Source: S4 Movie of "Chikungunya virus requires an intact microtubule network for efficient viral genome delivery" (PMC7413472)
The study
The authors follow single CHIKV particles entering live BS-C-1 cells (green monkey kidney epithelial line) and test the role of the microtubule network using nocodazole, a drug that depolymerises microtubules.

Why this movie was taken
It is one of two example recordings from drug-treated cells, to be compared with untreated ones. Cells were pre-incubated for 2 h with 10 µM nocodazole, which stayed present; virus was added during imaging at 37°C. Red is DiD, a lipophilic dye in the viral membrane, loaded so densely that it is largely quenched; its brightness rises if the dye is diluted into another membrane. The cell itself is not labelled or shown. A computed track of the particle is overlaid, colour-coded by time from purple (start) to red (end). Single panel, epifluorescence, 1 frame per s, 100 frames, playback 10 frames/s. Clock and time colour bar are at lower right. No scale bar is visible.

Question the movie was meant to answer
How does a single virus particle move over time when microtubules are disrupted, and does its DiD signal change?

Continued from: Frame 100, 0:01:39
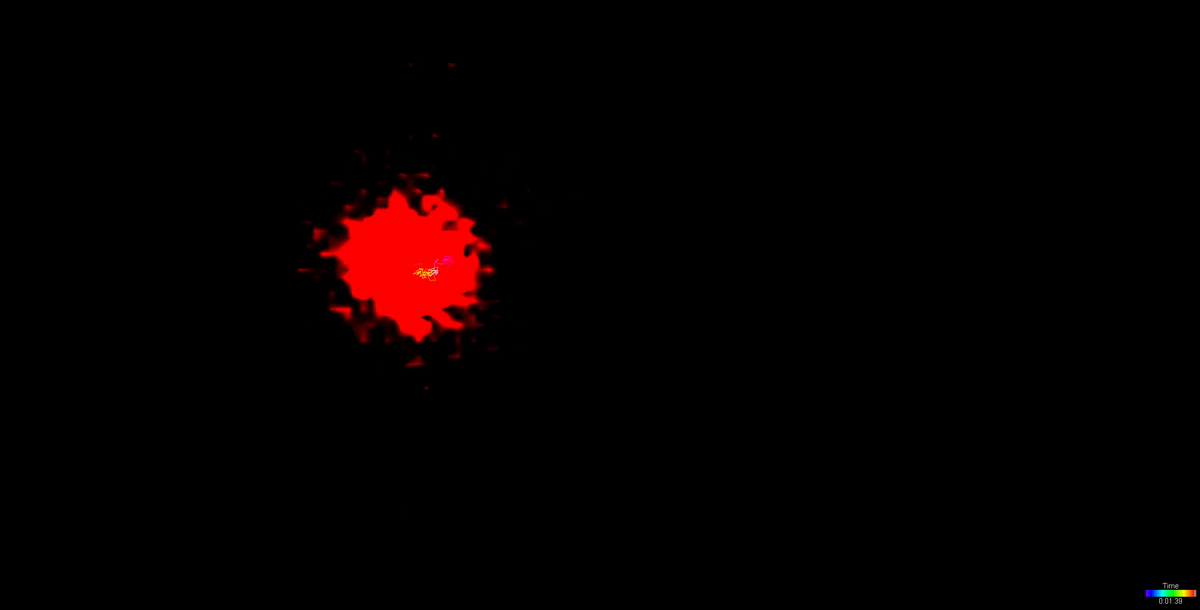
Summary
CHIKV normally enters by endocytosis, and acid in the endosome triggers E1 to fuse the viral envelope with the endosomal membrane, mostly in early endosomes (PMC4517121). Fusion or hemifusion dilutes the DiD and makes it brighten. Endosomes usually travel on microtubules, which nocodazole should have removed.

Here one virion, or the vesicle holding it, stayed within a small area throughout. It lingered near its starting site until about 13 s, hopped about half a spot width by 17 s and did not return. It crept to the far side of the tangle during the 40s, stepped partway back at 67 s, and moved outward again before the end. Net displacement was about one spot width, with no long directed run. Membrane and cortical actin may have held and jostled it, but neither is labelled.

DiD fell with the hop to about 60% of its first level, stayed low and flickering from 17 to 66 s, nearly vanished at 66 s, then from 67 to 93 s regained its first level. Flashes such as 52 s collapsed within a second or so. Changes of focus explain this better than fusion, because the signal never clearly exceeded its starting level. At 98 s DiD jumped to a spot more than four times wider and saturated, which remained at 99 s. This is most likely fusion or hemifusion, just as the recording ended.

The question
The movie answers the movement part fairly clearly for this particle: with nocodazole it moves slowly, back and forth, within a small area. It is less clear that it is caged, since its displacement kept growing with time as in slow diffusion. The DiD part is answered well in kind but not in size. The signal fluctuates within one range until 97 s, then rises sharply at 98 s and holds at 99 s, as expected of dequenching. The study's companion recordings, two described without any drug and one with nocodazole, each show a similar jump near their end, and in one, described as ending in hemifusion, it holds for about ten seconds. That makes an arriving clump less likely here, though two bright frames cannot exclude it. Fusion, or at least hemifusion, therefore probably occurred without long-range microtubule transport.

Confinement alone does not show the drug's effect. One companion particle without the drug makes a long, fairly straight run before its jump, another stays relatively static, and the other nocodazole-treated particle wanders over a much longer looping path. Saturation hides the size of the rise, capsid release is not shown, microtubule loss is not shown, and one particle gives no fusion frequency. In HEK293T cells nocodazole lowered CHIKV infection, at least partly at a step after fusion (PMC2900206), so lipid mixing here would not mean that infection is unaffected.

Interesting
The hop at about 16 s comes with a lasting drop in DiD, and the recovery at 67 s comes with a step partway back. The virion may have moved in depth as well as sideways, for example on uptake into a vesicle that later returned to focus. I am fairly sure of the timing, unsure of the cause, as a change of microscope focus could also dim the signal. Labelled clathrin and Rab5, a surface-accessible quencher and imaging in three dimensions would show when the virion is internalised.

The virion's outward, backward and outward wandering could be free diffusion of a vesicle in crowded cytoplasm, or carriage with actin, cell movement or stage drift. I am moderately sure of the order, unsure of the cause. Fiducial beads, labelled actin and an actin inhibitor would separate these.

The large rise appears within one second, and its spot is centred at the far edge of the tangle, close to where the virion had moved since 94 s. DiD may spread very quickly once the membranes merge. I am fairly sure of the rise, unsure of how much dye moved and whether a pore opened. Faster, unsaturated imaging with a pH sensor and capsid label, plus bafilomycin to block acidification, would test this.

